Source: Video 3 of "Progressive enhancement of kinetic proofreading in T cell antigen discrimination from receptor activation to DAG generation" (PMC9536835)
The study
The authors use a light-gated receptor in Jurkat cells (a human T cell line) to ask how the lifetime of ligand binding affects steps of antigen signalling. Cells express a chimeric receptor, zdk-CAR, and sit on a supported lipid bilayer carrying its ligand, LOV2. The receptor can bind LOV2 in the dark; blue light interrupts binding. The bilayer also carries ICAM-1, which holds cells down independently of light.

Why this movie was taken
It tests a live reporter of LAT, a signalling scaffold protein, with ICAM-1 adhesion. Single grey panel: fluorescence of the LAT reporter (Halo-tagged, JF549 dye, by the methods) imaged by TIRF, which shows the cell surface touching the bilayer. Reporter expression varies between cells. Cells had adhered for 5 min before the start. The top-left label gives the blue LED status; the clock is MM:SS, 00:00 to 06:59, about 2 s per frame. Caption: 2 min strong blue light, then 3 min dark, "two cycles"; the file ends at about 7 min with the LED on. Scale bar 20 µm.

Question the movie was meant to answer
How, if at all, do the amount and distribution of LAT signal under the cells change when blue light is switched on and off?

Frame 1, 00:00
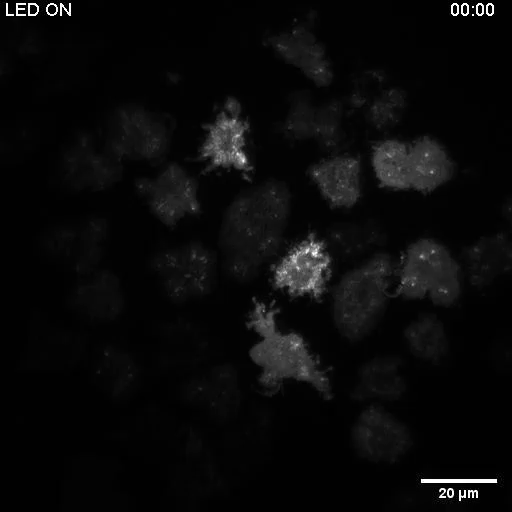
These Jurkat T cells rest on a bilayer that mimics an antigen-presenting surface. In the dark, the zdk-CAR receptor can bind LOV2. Bound receptors are phosphorylated by Lck and recruit ZAP-70, which in T cells generally phosphorylates LAT, a membrane-anchored adaptor. Phospho-LAT then collects Grb2, Gads-SLP-76 and PLCγ1, and this multivalent crosslinking can gather LAT into clusters that drive calcium and Ras signalling. Blue light interrupts receptor binding while ICAM-1 keeps holding the cells through their integrin LFA-1, so the experiment asks whether LAT clusters depend on continued receptor engagement. The reporter shows where LAT is, not whether it is phosphorylated.

The LED has just come on, so this frame is close to the bound state. In the companion LOV2 movie (Video 1), the first lit frame still shows ligand gathered under the cells. The cells have spread, several with spiky or branched edges, so adhesion and actin-driven protrusion are under way. In many cells LAT is mostly diffuse across the contact, with several bright puncta that could be signalling clusters or LAT-carrying vesicles close beneath the membrane. Two bright, ragged cells have much patchier LAT, perhaps from membrane folds, uneven contact or clustering. Brightness differences between cells largely reflect expression, so each cell must be compared with itself.

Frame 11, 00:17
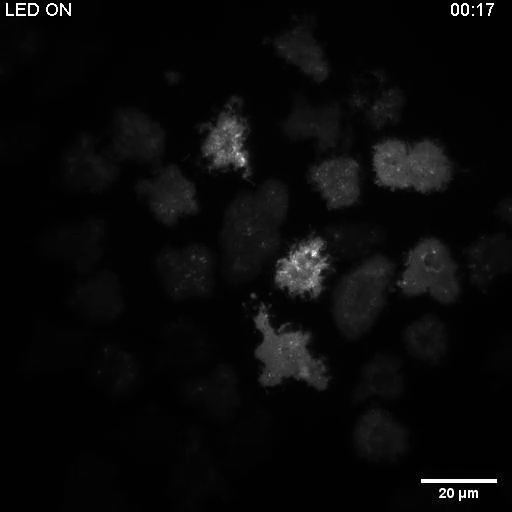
LAT begins to leave its compact clusters about 10 s after the light comes on, while the membrane pool stays. Puncta hold their number until about 00:11, and roughly a fifth are gone by 00:17. They fade in the joined pair (perhaps one two-lobed cell, since its contact of about 220 µm² matches single neighbours), the star-shaped cell and the heart-shaped cell. Diffuse LAT beneath them keeps its brightness, so bleaching or loss of contact is an unlikely main cause. Probably the receptors release LOV2 first, then phosphatases outpace Lck and ZAP-70, and LAT loses the phosphotyrosines that Grb2 and its partners crosslink. The lag fits such a sequence. It favours the fading puncta having been signalling clusters, though vesicles could also have left the TIRF layer. Some cells keep puncta, and the two ragged cells stay patchy.

The star-shaped cell pulls in its fingered arm and leaves small specks, perhaps membrane remnants on the bilayer. A dark, rimmed gap in the heart-shaped cell may be membrane lifting locally. Most footprints still hold about 95% of their area, consistent with ICAM-1 adhesion.

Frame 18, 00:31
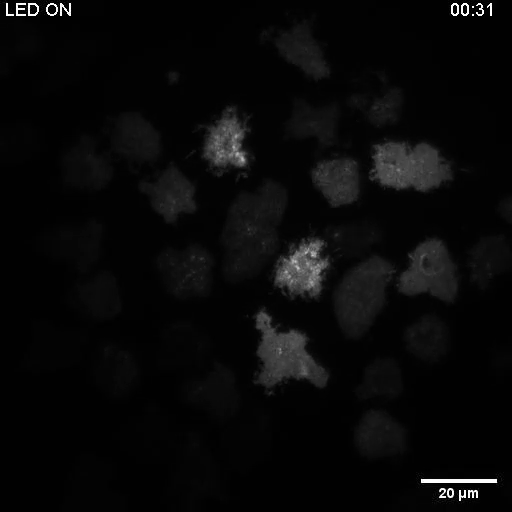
LAT is dispersing at close to its full pace, and puncta have fallen to about half their starting number. The polygonal cell beside the joined pair loses most of its remaining puncta, the heart-shaped cell loses those along its lower edge, and a dim cell at the lower left also evens out, while all keep a diffuse LAT pool. This fits clusters coming apart as phosphotyrosines are removed, with LAT staying in the membrane. The brightest patches in the lower ragged cell soften too, so part of its unevenness probably depends on binding. A few spots persist in the star-shaped cell's centre and the elongated cell, perhaps vesicles or slow-dissolving clusters.

A second response is starting: footprints are drawing in, to about 87% of their starting area on average, although ICAM-1 still holds the cells. The upper ragged cell draws in its tips and the star-shaped cell its arm. Losing receptor engagement may weaken spreading as well as clustering, since in other T cell work ICAM-1 alone did not induce spreading [PMC6154019]. Local protrusion continues, with the joined pair's margin more notched and thin spikes on the oval cell.

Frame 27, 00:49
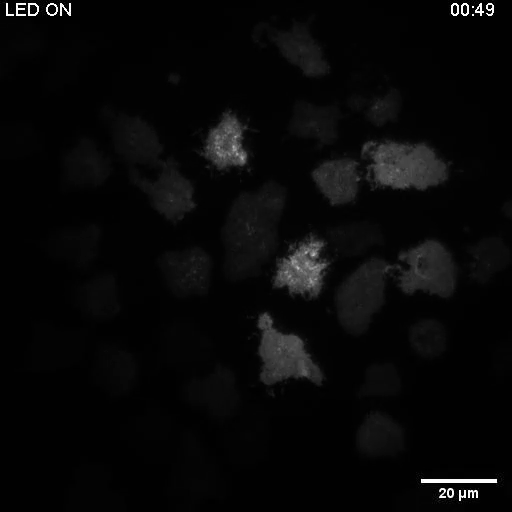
The LAT pool is now close to its unbound state: most of the cluster loss is over, and only a slower remainder is fading. The spots left in the star-shaped cell's centre dim into even membrane signal, and the dim punctate cell left of the lower ragged cell has fewer. Their fading fits slow-dissolving clusters, though vesicles leaving the TIRF layer could look the same. The elongated cell keeps central spots. The lower ragged cell has lost much of its bright patchiness and keeps a finer texture, so only that residue is likely to be membrane shape.

Contact shrinkage is now the larger change. Across the population footprints average about 79% of their starting area, so the cells keep ICAM-1 attachment but hold less membrane against the bilayer. Loss of receptor-driven actin spreading is a likely cause. Edges stay active within this retreat: the joined pair extends ruffled, looped membrane toward the polygonal cell, the heart-shaped cell sends a thin process toward the oval cell while its lower notch fills in, and the star-shaped cell smooths its outline.

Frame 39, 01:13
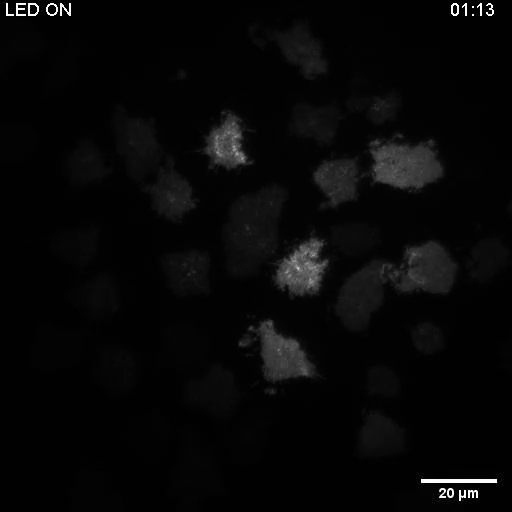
LAT now sits on an unbound plateau. It stays spread through the contact membrane with no new wave of clustering, which suggests that phosphatases and the loss of receptor input hold the scaffold apart. The elongated cell's central spots dwindle to about one clear point, and their shifting fits mobile vesicles or last clusters dissolving. The dim punctate cell keeps several spots, and the lower ragged cell keeps a reduced texture, so these residues probably do not need ongoing binding.

Footprints keep contracting, to about 74% of their starting area on average, and the dimmer cells shrink most. LAT signal summed under the cells therefore falls further, through lost contact as well as some dimming. Actin-driven remodelling continues on ICAM-1 within these smaller contacts. The joined pair withdraws its looped membrane within about 8 s, then pushes small ruffles from its upper edge. The polygonal cell grows a lower protrusion, and the star-shaped cell absorbs its round upper lobe while patchy membrane touches down beside it. In the heart-shaped cell, the rimmed gap opens into an arc, whose brighter LAT is more likely folded membrane than renewed signalling.

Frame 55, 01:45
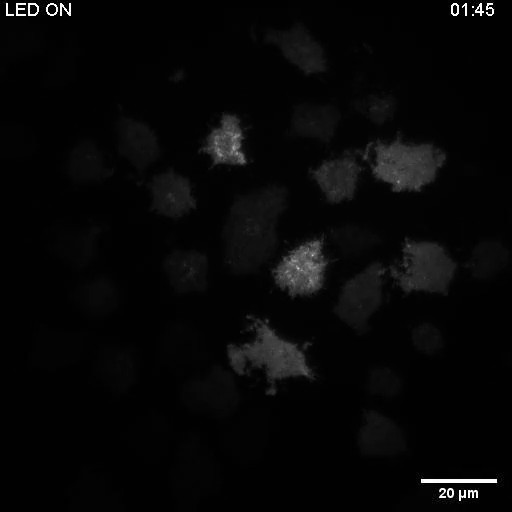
LAT stays dispersed even where the cells make fresh contact with the bilayer. The star-shaped cell shows this best. The patchy membrane beside it extends into a curved flap by about 01:29, encloses a dark gap, then fills in by 01:45 to form a broad lobe continuous with the cell body. LAT enters this lobe as an even membrane pool without obvious clusters. New contact on ICAM-1 therefore does not visibly assemble LAT, consistent with light keeping the receptor from binding LOV2 there.

Such growth is the exception. The population's contraction is levelling off near 70% of the starting area, so ICAM-1 supports a smaller stable footprint with local exploration. In the heart-shaped cell, the gap inside the arc becomes scalloped and largely closes, and the bright arc disappears with it, supporting a membrane edge or fold rather than renewed signalling. The polygonal cell withdraws its lower protrusion by 01:29, and the joined pair again extends thin, looped membrane toward it.

The elongated cell loses its clear central point, leaving faint specks. A small bright spot in the joined pair is isolated, perhaps a vesicle. The lower ragged cell keeps only its reduced texture.

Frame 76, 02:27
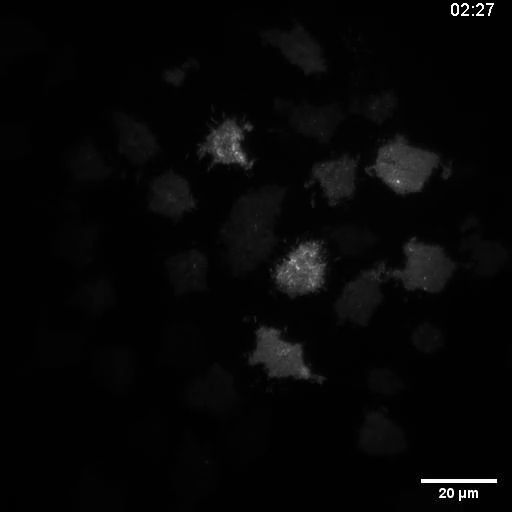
The system has just switched to binding-permissive conditions: the LED goes off between 01:59 and 02:01, yet about 25 s later LAT is still mostly dispersed. Delay is expected, since LOV2 reverts slowly in the dark and receptor occupancy in earlier work rose around 30 s after light removal [PMC6488292]. In the companion LOV2 movie, only about a quarter to a third of the ligand's dark-phase recovery under cells is complete by this clock time. Lck and ZAP-70 must then rebuild LAT phosphotyrosines.

A few points become clear in the dark in the heart-shaped cell and the star-shaped cell's centre. They may be the first clusters, but vesicles entering the TIRF layer could look the same. The joined pair's bright spot strengthens by 01:53, still under light, so rebinding cannot have started it.

Footprints stay at their contracted size, about 68% of the starting area. The star-shaped cell begins withdrawing its new lobe under light and has lost it by 02:27, so that contact was transient. The joined pair's edge smooths as its loops retract, while the upper ragged cell sends out radial spikes and the polygonal cell a small flap. These late protrusions could reflect renewed receptor signalling, but similar remodelling occurred under light.

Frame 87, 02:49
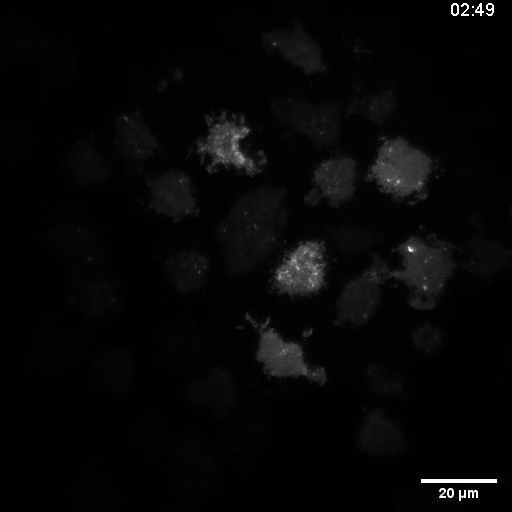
LAT is now reassembling into clusters as the receptor regains its ligand. About 30 to 50 s after the LED went off, compact puncta appear in many separate cells: a spot in the heart-shaped cell's upper corner emerges by about 02:31 and becomes its brightest feature, several gather along the joined pair's lower side, and the elongated cell and dim neighbours regain points. This shared timing favours renewed phosphotyrosine crosslinking over chance vesicle arrivals, though individual spots remain ambiguous. Clusters return more slowly than they dissolved, probably because slow LOV2 recovery limits receptor rebinding. Most LAT is still diffuse, so only part of the pool is recruited.

Contacts begin to re-expand at the same time, from about 68% to 74% of the starting area on average, led by the heart-shaped and upper ragged cells. The joined pair grows a ruffled fringe, the heart-shaped cell adds a looped lower lobe by 02:45, the polygonal cell's flap broadens, and the star-shaped cell extends branched processes and a small fan. Renewed receptor signalling to actin is now a likelier cause, because the rise is shared and follows the switch. The lower ragged cell becomes only slightly patchier so far.

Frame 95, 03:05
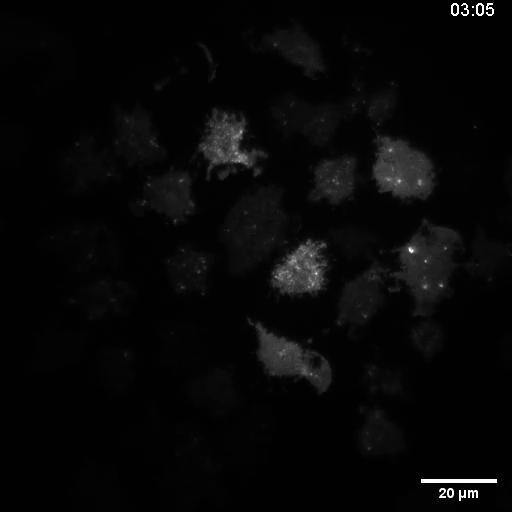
LAT clustering is spreading through the population about 1 min into the dark phase, and puncta have regained more than half of the number they lost. The heart-shaped cell now has several separate puncta besides its bright corner spot, including a pair low in the contact. The joined pair gains a spot near its upper edge and strengthens another along its lower side. The polygonal, oval and dim punctate cells, and several fainter ones, also show more points. Scattered new sites in many cells fit local phosphotyrosine crosslinking wherever receptors rebind, more than growth from one seed, though single spots could still be vesicles. Diffuse LAT still dominates.

Footprints expand with it, to about 86% of their starting area from 74% only 16 s earlier. The star-shaped cell's fan rounds out around a dark gap, and the heart-shaped cell unrolls a smooth lamella from its upper side while its lower lobe fills in. LAT is even in the lamella, but compact spots stand at the fan's base from about 02:53, so clusters can form beside very new contact. The joined pair loses its fringe as its margin smooths. Sheet-like edges suggest Arp2/3-driven actin, probably boosted by receptor signalling because spreading is now shared across cells.

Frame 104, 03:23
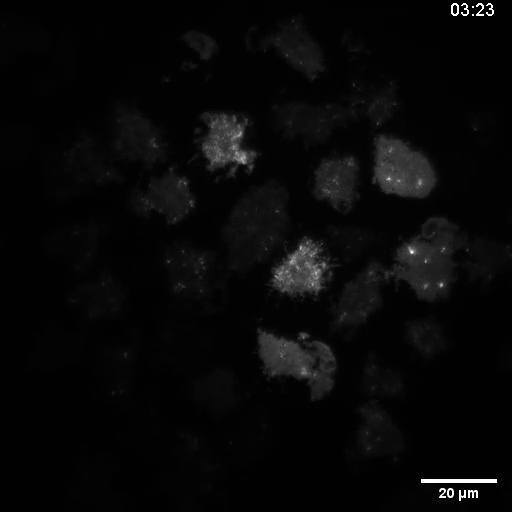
LAT clustering is still spreading, more slowly, while earlier sites are maintained about 80 s into the dark. The joined pair keeps its row of puncta along the lower side, and the heart-shaped cell keeps its low pair, with little drift over 18 s. Such persistence favours membrane-anchored assemblies; in other T cells, plasma-membrane LAT assemblies are largely immobile and need LAT phosphorylation, whereas vesicles are more transient [PMC12071625]. New sites continue: the dim punctate cell gains many points across an enlarged contact, the star-shaped cell's low spot begins to brighten, and the heart-shaped cell's upper-right spot strengthens while its corner spot weakens somewhat. Diffuse LAT still dominates.

Contacts have regained about 92% of their starting area on average, and the dim punctate cell's grows by roughly half in this interval. The star-shaped cell withdraws its pointed tip while its fan fills in and extends. A small tuft touches down on its upper side at about 03:21, already carrying a compact LAT spot. The heart-shaped cell pulls in its lower lobe, and its upper lamella shrinks into a curled rim, probably a ruffle or partly lifted membrane. The polygonal cell pushes out a small loop. Individual edges thus retract within an overall expansion.

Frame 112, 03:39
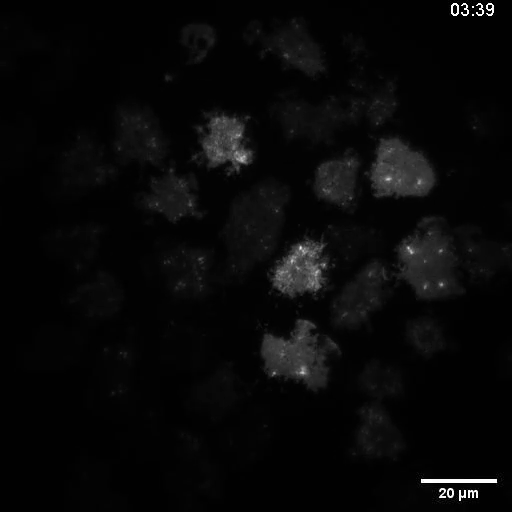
LAT clustering is now strengthening in the star-shaped cell, about 95 s into the dark, while other cells turn over the clusters they already have. A spot low in its contact roughly doubles in strength after 03:23, and another rises along the lower left edge from about 03:29, over diffuse LAT that changes much less. Puncta already stood in this cell's centre and at its fan base, so individual sites, rather than the whole cell, seem to cross the clustering threshold late.

In the joined pair, two neighbouring lower puncta give way to one brighter spot, which may be coalescence or loss of one, and its upper spot fades. The heart-shaped cell keeps its low pair, but its corner spot becomes a doublet and its central one weakens. Clusters therefore persist as sites while their makeup probably changes.

Contact area levels off near 95% of its starting value, so actin is now redistributing contact more than expanding it. The star-shaped cell pushes a broad lobe up from its small tuft, with the tuft's LAT spot staying in place, as its fan draws back to a thin fringe. The heart-shaped cell's curled rim fades into a thin margin, and the polygonal cell withdraws its loop.

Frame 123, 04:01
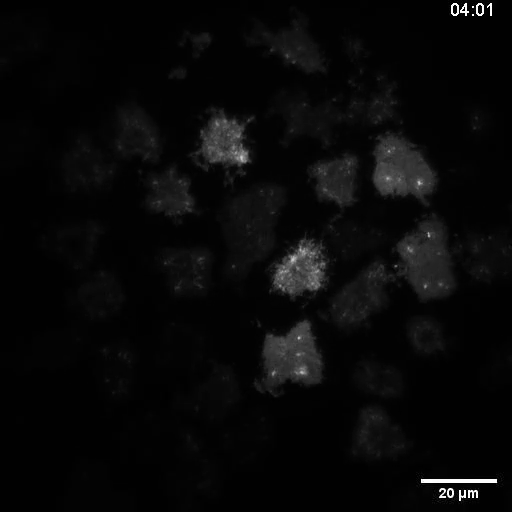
LAT clusters are now mostly persisting and strengthening at existing sites, about 2 min into the dark, in contacts that have stopped expanding. In the star-shaped cell, the compact spot that arrived with the upper tuft at about 03:21 has stayed nearly still while the lobe spread around it, and it brightens by 04:01. Clustering therefore did not have to wait for a mature contact here. The lobe this cell made under light stayed even, so the contrast fits receptor engagement, rather than ICAM-1 contact alone, permitting assembly, though one spot could be a vesicle or dense membrane. The heart-shaped cell gains a bright spot near its upper end, where its rim has settled into a filled edge, so timing relative to contact differs between sites.

Turnover continues: the heart-shaped cell keeps its low pair, but its corner doublet dims and its older upper-right spot nearly fades, so sites probably differ in how well phosphorylation is sustained. The joined pair's upper spot returns.

Meanwhile, the star-shaped cell withdraws its fan within about 8 s, narrows its lobe to a point and pushes ruffles from its opposite corner. The oval cell's margin ruffles near the heart-shaped cell, so actin is still redistributing contact.

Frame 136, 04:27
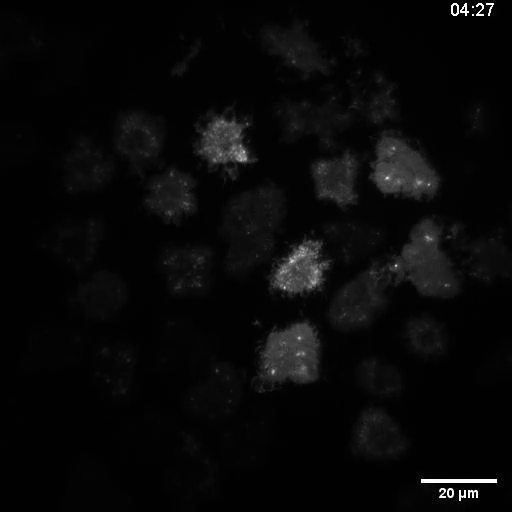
LAT clustering is now in turnover, about 2 min 25 s into the dark, with losses and gains coexisting under the same permissive conditions. The heart-shaped cell loses one member of its low pair by about 04:13, its corner spots fade, and its upper spot broadens, while diffuse LAT remains. That pair's earlier stability was therefore temporary. Local dephosphorylation could disperse these clusters, but the cell is also developing a waist, so changing contact may contribute. In the joined pair, the lower right spot gains a neighbour by about 04:19 and the left one persists, so loss is not general.

The star-shaped cell fills its upper notch by about 04:19 into a squarer contact. Its central, lower and upper clusters stay put as the membrane spreads around them, and LAT in the newly filled area is mostly even. Clusters thus seem anchored while the diffuse pool follows the edge.

Branched membrane fills the space between the oval and heart-shaped cells, and either could own it. A point on its heart-shaped side brightens by 04:05 and then stays fixed; it could be a cluster in a process or a membrane remnant. Average contact area holds at about 96% of its starting value, so this reshaping is not a net expansion.

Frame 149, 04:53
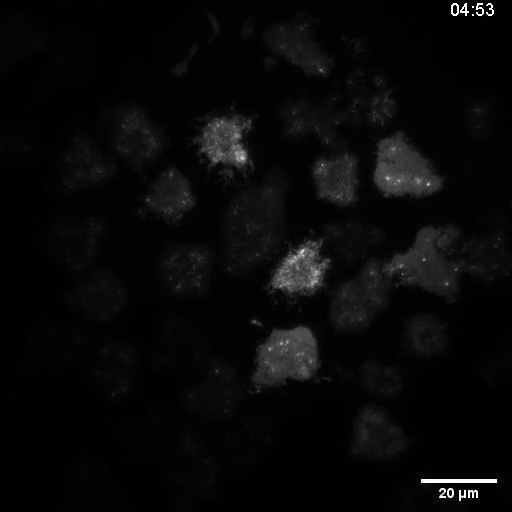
LAT clustering is being redistributed late in the dark phase, nearly 3 min after the LED went off, while receptor binding is still permitted. In the star-shaped cell, the bright lower-left spot fades after about 04:41 and many smaller puncta appear across the contact, including a group at the upper left by 04:53. Scaffold molecules may be moving to newly engaged receptors, though spreading could also have displaced or dispersed the old cluster. The joined pair instead keeps its lower puncta and gains another, making a row of four, so individual cells sustain clusters differently.

Local contact growth accompanies this turnover. The star-shaped cell's looped fringe fills into a lower-left lobe by 04:41. The heart-shaped cell fills an arm toward the oval cell, with LAT continuous with its body, so the branched membrane there was probably largely its own. The fixed point merges into this arm by about 04:35 as membrane fills in around it, arguing against a stable remnant. The heart-shaped cell's upper spot also fades, while separate points appear in its centre and new arm.

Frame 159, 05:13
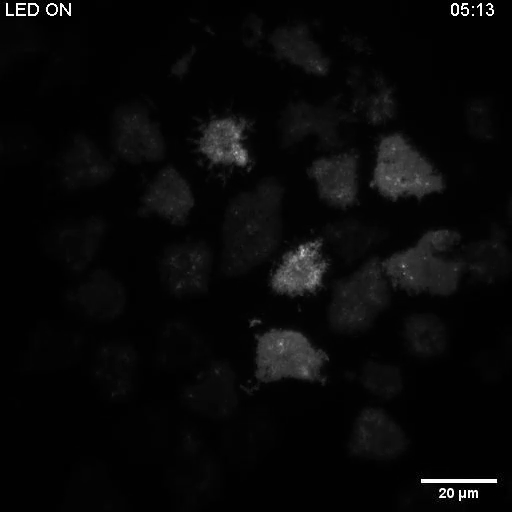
LAT clusters are starting to come apart for a second time as blue light again interrupts receptor binding. The LED comes on between 04:59 and 05:01. Puncta persist almost unchanged for the first few seconds, then decline from about 05:05 across many cells. The star-shaped cell still holds its scattered puncta at 05:03 and loses most by 05:13, while diffuse LAT remains. The joined pair's row dims, and the polygonal and dimmer cells begin to even out. This shared timing after minutes of unsynchronised turnover points to lost receptor input, probably letting phosphatases strip LAT's crosslinking sites. The repeated lag suggests that LAT outlasts ligand release. It also shows that the dark-phase clusters still needed continuing engagement.

Not all spots disappear: the heart-shaped cell loses its central one but keeps a pair in its arm, either slower clusters or vesicles. The lower ragged cell's bright patches also begin to soften.

Contact area has barely begun to fall, at about 93% of the starting value. The heart-shaped cell fills a gap in its arm and broadens, and the star-shaped cell extends a lower-right corner, so cluster loss leads contact change. Small dark gaps in the joined pair probably mark locally lifted membrane, which may also remove some signal there.

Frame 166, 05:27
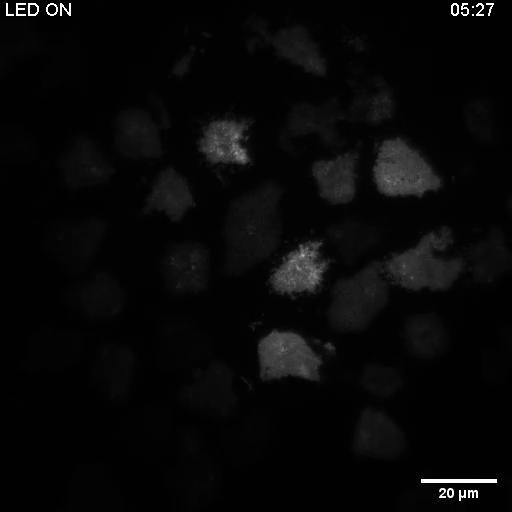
LAT is completing most of its second dispersal about 25 s after the light returned, again leaving a diffuse membrane pool. The number of puncta had halved by about 05:17. The joined pair's row of puncta fades until only faint traces remain, even as its dark gap largely fills in, so lifted membrane is an unlikely cause of that loss. The heart-shaped cell's arm pair also dims steadily, favouring slow-dissolving clusters over vesicles, and the oval and polygonal cells become more even. The lower ragged cell evens out markedly too, so much of its dark-phase patchiness depended on binding. A short lag, a fast loss and a slow remainder resemble the first light phase, supporting reversible control by receptor engagement. Probably the best-crosslinked clusters take longest to lose enough phosphotyrosines. The dim punctate cell and the star-shaped cell's centre keep weak points.

Footprints again contract across the population, to about 84% of the starting area, following cluster loss by several seconds. The joined pair loses its lower spikes, the upper ragged cell draws in its radial ones, and the heart-shaped cell's upper lobe becomes notched. The star-shaped cell pulls back its lower-right corner while a looped fringe extends from its right side, then breaks into patches, so local protrusion continues.

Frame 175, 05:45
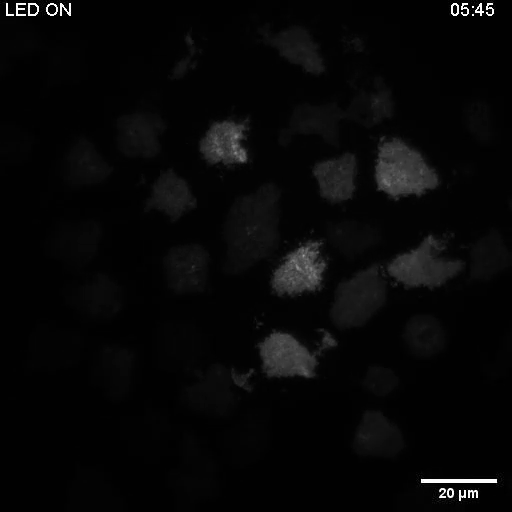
LAT is returning to its unbound, diffuse state about 45 s after the light came back. The slow remainder from the dark phase is now dissolving: the star-shaped cell's central points blend into even membrane signal by about 05:37, and the heart-shaped cell's arm pair fades over the same interval while LAT beneath it persists. This fits the last phosphotyrosine crosslinks being lost without LAT leaving the membrane. The elongated and dim punctate cells keep a few points, and the lower ragged cell settles to the finer texture it had in the first light phase.

Footprints keep contracting, to about 76% of the starting area on average, so loss of receptor engagement again reduces spreading while ICAM-1 holds the cells. The heart-shaped cell withdraws its notched upper lobe to a ragged point by about 05:37, and its arm tip recedes, leaving specks beside the oval cell. The star-shaped cell shrinks and roughens its margin, while membrane patches widen on its right and another grows at its lower left. These are probably its own thin processes, linked by membrane outside the TIRF layer, though the left one could belong to its dim neighbour.

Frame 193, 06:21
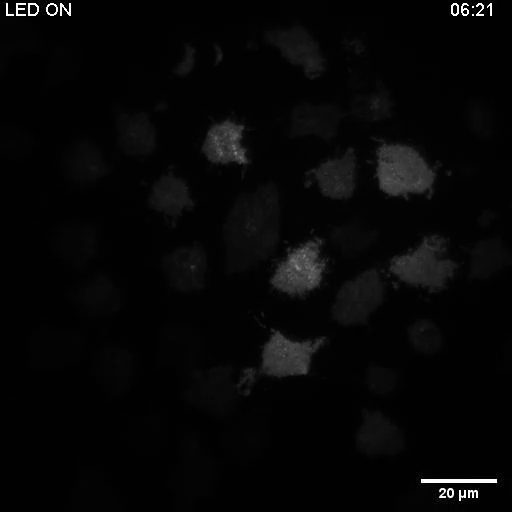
LAT is back on its unbound plateau, more than a minute after the light returned. It stays spread through the membrane in the joined pair, star-shaped and oval cells, with only faint scattered points and no shared return of clusters. Both light phases therefore end in a similar state, supporting reversible control by receptor engagement. The dim punctate cell keeps one clearer spot that barely moves, perhaps a last cluster or fold. The lower ragged cell retains a fine texture and a short central streak, more likely membrane shape than renewed signalling.

Contacts settle toward the small size seen in the first light phase, about 70% of the starting area. Fresh contact again forms locally without visible clustering. The star-shaped cell's right-hand patch joins its body as a tapering process by 06:15, supporting my guess that it was this cell's own membrane; the lower-left patch remains ambiguous. The heart-shaped cell rebuilds its upper lobe as looped, ruffled membrane while its arm recedes, and the polygonal cell puts out a small tuft. ICAM-1 adhesion and actin probably sustain this remodelling, which does not require assembled LAT clusters.

